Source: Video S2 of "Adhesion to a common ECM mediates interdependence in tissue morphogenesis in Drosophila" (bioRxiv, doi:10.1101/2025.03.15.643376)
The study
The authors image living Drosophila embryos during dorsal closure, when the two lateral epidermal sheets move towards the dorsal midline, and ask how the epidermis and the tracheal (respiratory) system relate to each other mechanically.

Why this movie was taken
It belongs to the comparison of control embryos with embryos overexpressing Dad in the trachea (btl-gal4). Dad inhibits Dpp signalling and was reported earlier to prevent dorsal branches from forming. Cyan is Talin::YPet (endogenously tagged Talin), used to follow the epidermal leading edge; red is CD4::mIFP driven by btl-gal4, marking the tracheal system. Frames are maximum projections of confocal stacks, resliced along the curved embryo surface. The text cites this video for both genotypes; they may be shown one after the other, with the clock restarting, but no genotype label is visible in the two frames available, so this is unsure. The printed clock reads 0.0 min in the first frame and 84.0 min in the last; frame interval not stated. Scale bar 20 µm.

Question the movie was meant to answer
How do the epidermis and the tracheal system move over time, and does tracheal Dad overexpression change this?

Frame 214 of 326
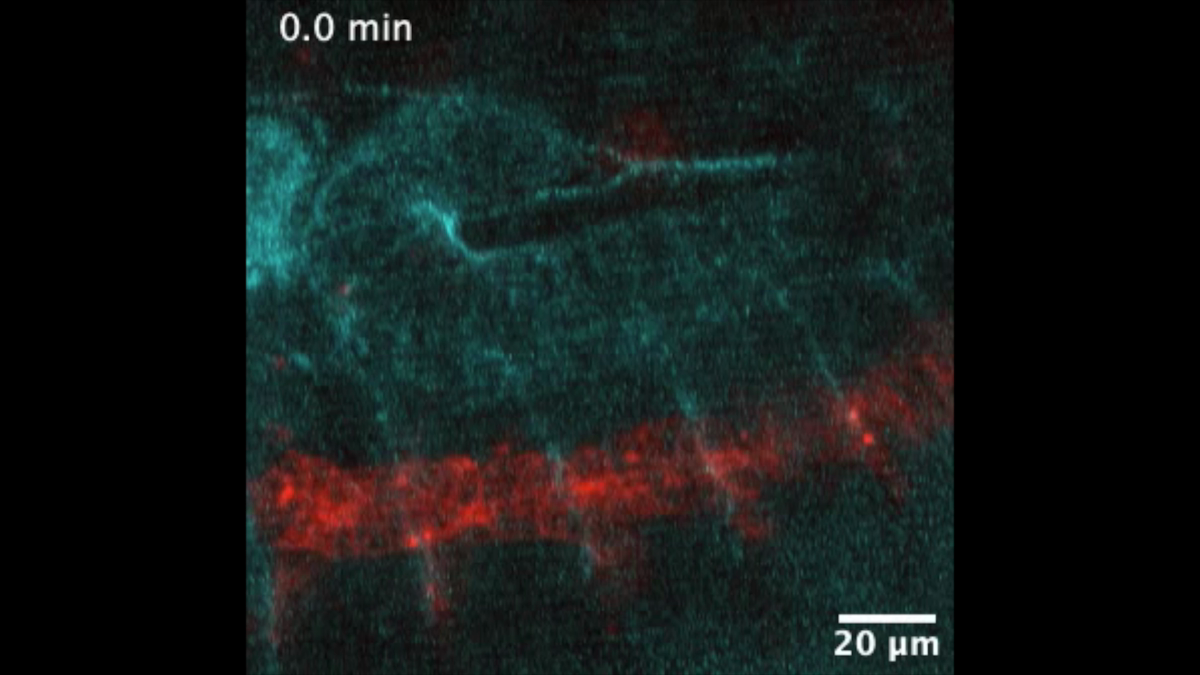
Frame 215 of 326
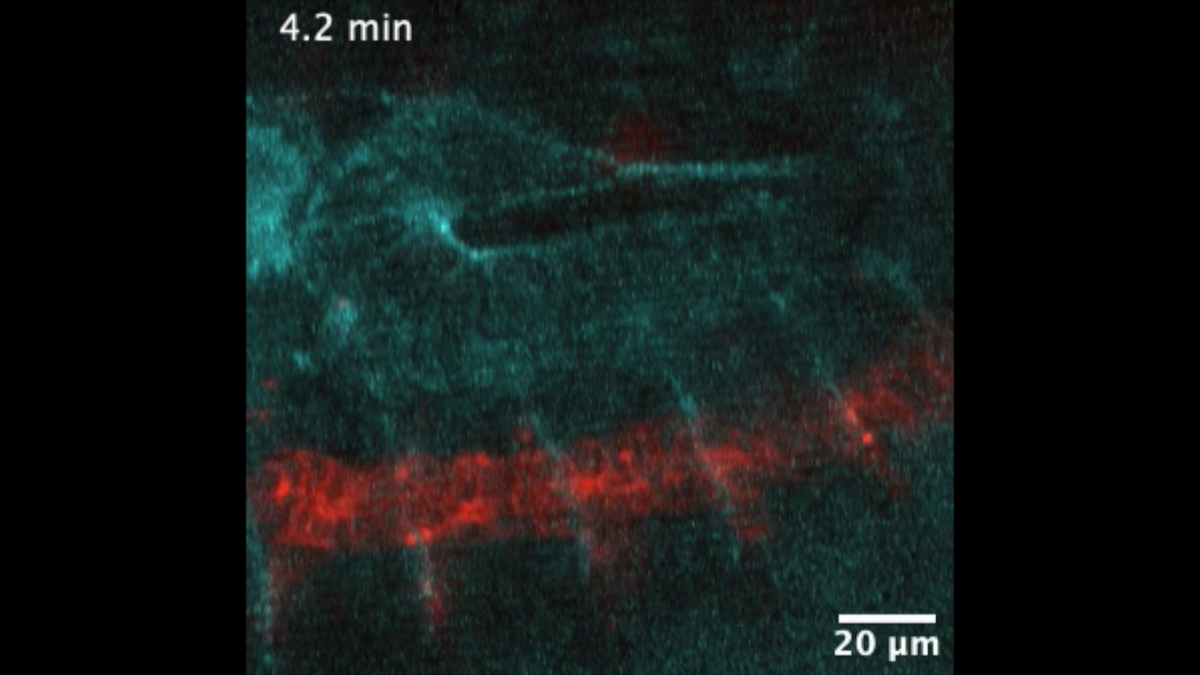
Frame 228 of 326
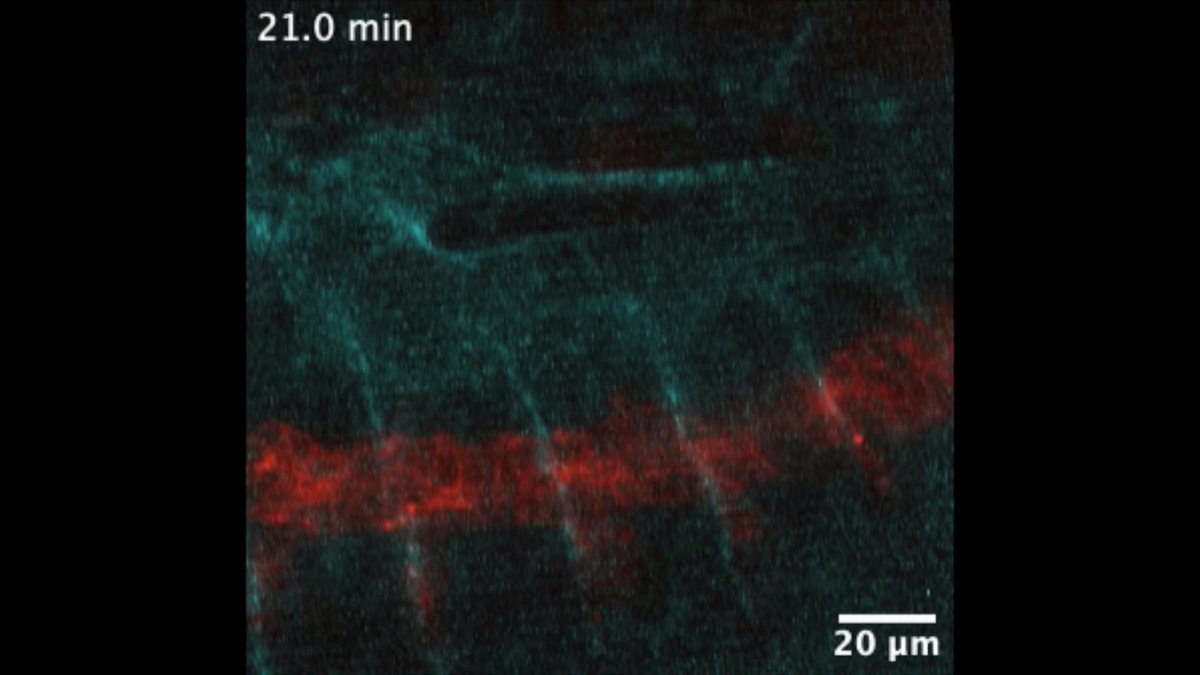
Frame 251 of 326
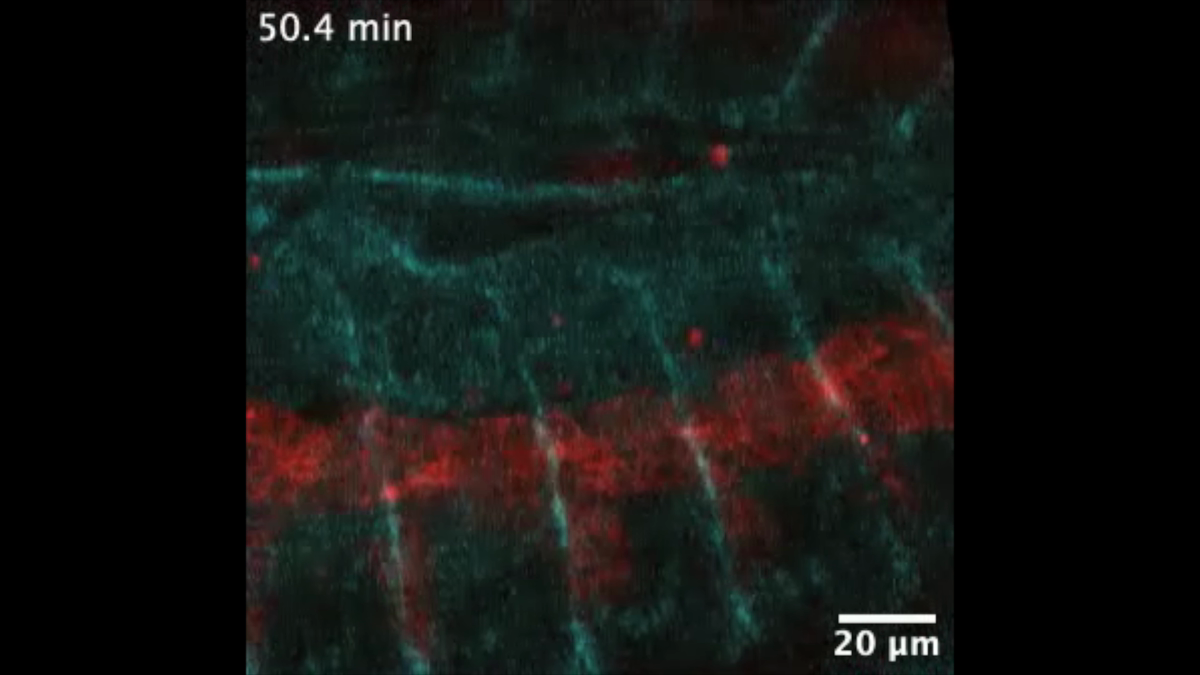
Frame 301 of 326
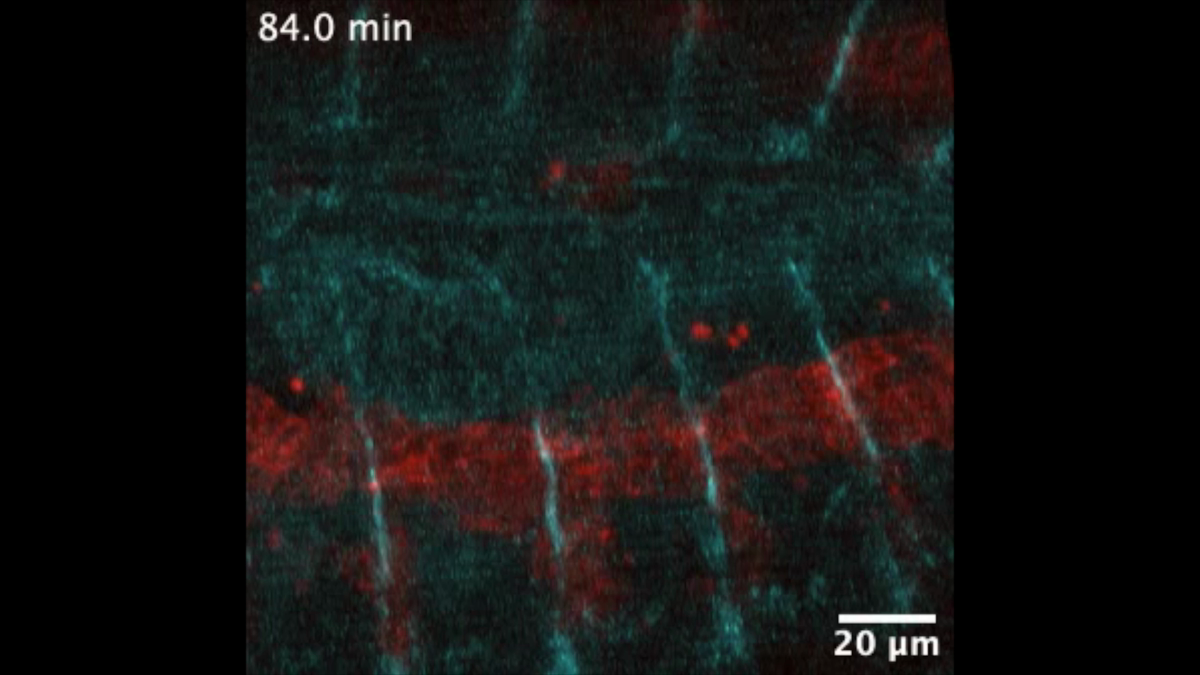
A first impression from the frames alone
Persistent btl-bright foci sit where Talin stripes cross the trunk: candidate branch-independent tethers. Seen: compact btl-bright points stay at or very near the crossing of a Talin stripe with the trunk's ventral margin. One lasts the whole sequence and the other through most of it. The better-resolved focus continues into a bright line inside the trunk. From about 21 to 84 min it shifts several micrometres axially and dorsally, together with the lower part of its stripe. Established: each tracheal metamere keeps a spiracular branch linking the trachea to the epidermis, and Talin links integrins to actin. Inference: these foci may be the segmental anchors through which epidermal movement reaches the trunk when dorsal branches are absent. The notes call for such a link without locating it.

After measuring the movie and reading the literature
Bright tracheal spots are not shown as tethers
In one fly embryo lacking dorsal airway branches, bright spots lie near two of about five places where muscle-attachment stripes cross the main airway, but they are replaced or fade, the airway slides several micrometres past one of them, and nothing measured shows that they hold the airway to the skin.

The tests that would settle this, depth in 3D, an adhesion label and a local cut, cannot be run on a projected movie. What follows concerns 2 of about 5 stripe crossings in one Dad embryo.

During dorsal closure the tracheal trunk moves dorsally with the epidermis even when Dad removes the dorsal branches. The first reader proposed that bright btl spots, where Talin stripes meet the trunk's ventral margin, are the tethers.

The spots exist after removing Talin bleed-through. Their continuity does not hold. At the second extension, two early spots disappear, one after sliding off the stripe; the final spot is first detected at 16.8 min in a third place. It then moves 8.7 µm anteriorly and 6.4 µm dorsally, confirming the reported shift, but its motion lies between those of trunk and ventral extension, and close coincidence with the stripe begins only around 42 min.

The posterior spot keeps to its stripe in 10 of 10 images from 16.8 to 54.6 min, and to the ventral extension, while neighbouring trunk moves about 6 µm anteriorly and 5 µm dorsally past it by 37.8 min. It does not move as part of the trunk. It then fades. Some facts favour attachment: its stability, a local Talin peak, its being smaller than most free bright bodies, and a local stop and slight reversal of trunk advance after it fades. But that plateau begins earlier and extends to trunk without a spot, and trunk displacement varies smoothly along the embryo, with no step at spotted crossings.

None of four other movies shows a clear equivalent, although only S8 has stripes and none combines them with Dad. Fig 7B, a still of another Dad embryo with Talin, shows no comparable spot at each crossing.

The paper already places a branch-independent link at tendon stripes: trunk-tendon contacts, protruding cells kept under Dad, and recoil when cut; the published version, PMC13260368, repeats this. Those cells are on the dorsal, superficial side. The ventral spots are visible in Fig 1E but not discussed. Spiracular branches do join trachea to epidermis, but no marker identifies them here.

My reading, inferred at about 65%: bright branch-base membrane at one crossing and a vesicle or fragment at the other, overlying stripes because both recur once per segment. The general idea is the paper's; the specific tether claim is unsupported, not disproved.

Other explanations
1. Segmental anchors moving the trunk (about 10%). For: nearness to stripes above coverage, the posterior spot's stability on its stripe and local Talin peak; and after that spot fades the local trunk stops and shifts back 1.3-2.1 µm ventrally by 84 min. Against: only 2 of ~5 crossings; spots replaced or lost; 5-7 µm slip past the posterior spot while it is still bright; trunk displacement varies smoothly along the embryo with no step at the two crossings with spots versus those without; the dorsal plateau near the posterior spot begins by 37.8 min, before fading, and also occurs at x 760-800. An elastic link would not be excluded by slip.
2. Spiracular-branch attachment or cells for at least one spot (about 15%). For: sacs remain joined to epidermis by spiracular branches. Against: no marker, not seen at each segment.
3. The paper's protruding cells seen end-on (about 5%). Against: those arrowed are on the dorsal margin with filopodia.
4. Bleed-through or compression as sole cause (under 5%): subtraction leaves the spots; it can whiten late crossings. Drift correction cannot produce relative slip.

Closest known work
Nearest: PMC13260368 (opened, passages), the published version of this study. Same: a dorsal-branch-independent tracheal-epidermal link at muscle attachments, kept under Dad, under tension when cut. Differs: protruding trunk cells, not ventral-margin spots. Left as new: only the positions and motion of these spots in one embryo, with no shown function.
PMC7050688 (opened, passages): tracheal sacs stay connected to the epidermis by spiracular branches. Same: a segmental link. Differs: larval progenitors, no mechanics.
PMC4718809: search result only, not opened.

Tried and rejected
Tests the tether claim needs: depth of spot and stripe, adhesion label, and cutting cannot be run on projections. Run: relative slip (against a rigid tether), trunk-motion step at spotted crossings (none), Talin enrichment (absent at one, ambiguous at the other), repeat (0 of 4 movies).
Corrected from my earlier draft: I had said trunk advance continues after the posterior spot fades. That holds farther anterior, but not locally, where the trunk stops and shifts back.
Rejected: the forward track of the second-extension spot that jumped between objects, and the backward track before 16.8 min, with its 0-84 min displacement. Stripe detection missed some crossings and gave a few false ones. Template matching was weak at one trunk box, x520 (minimum 0.58). The control half of S2 shows no clear margin spot, but its ventral margin is dim, so absence is weak evidence.

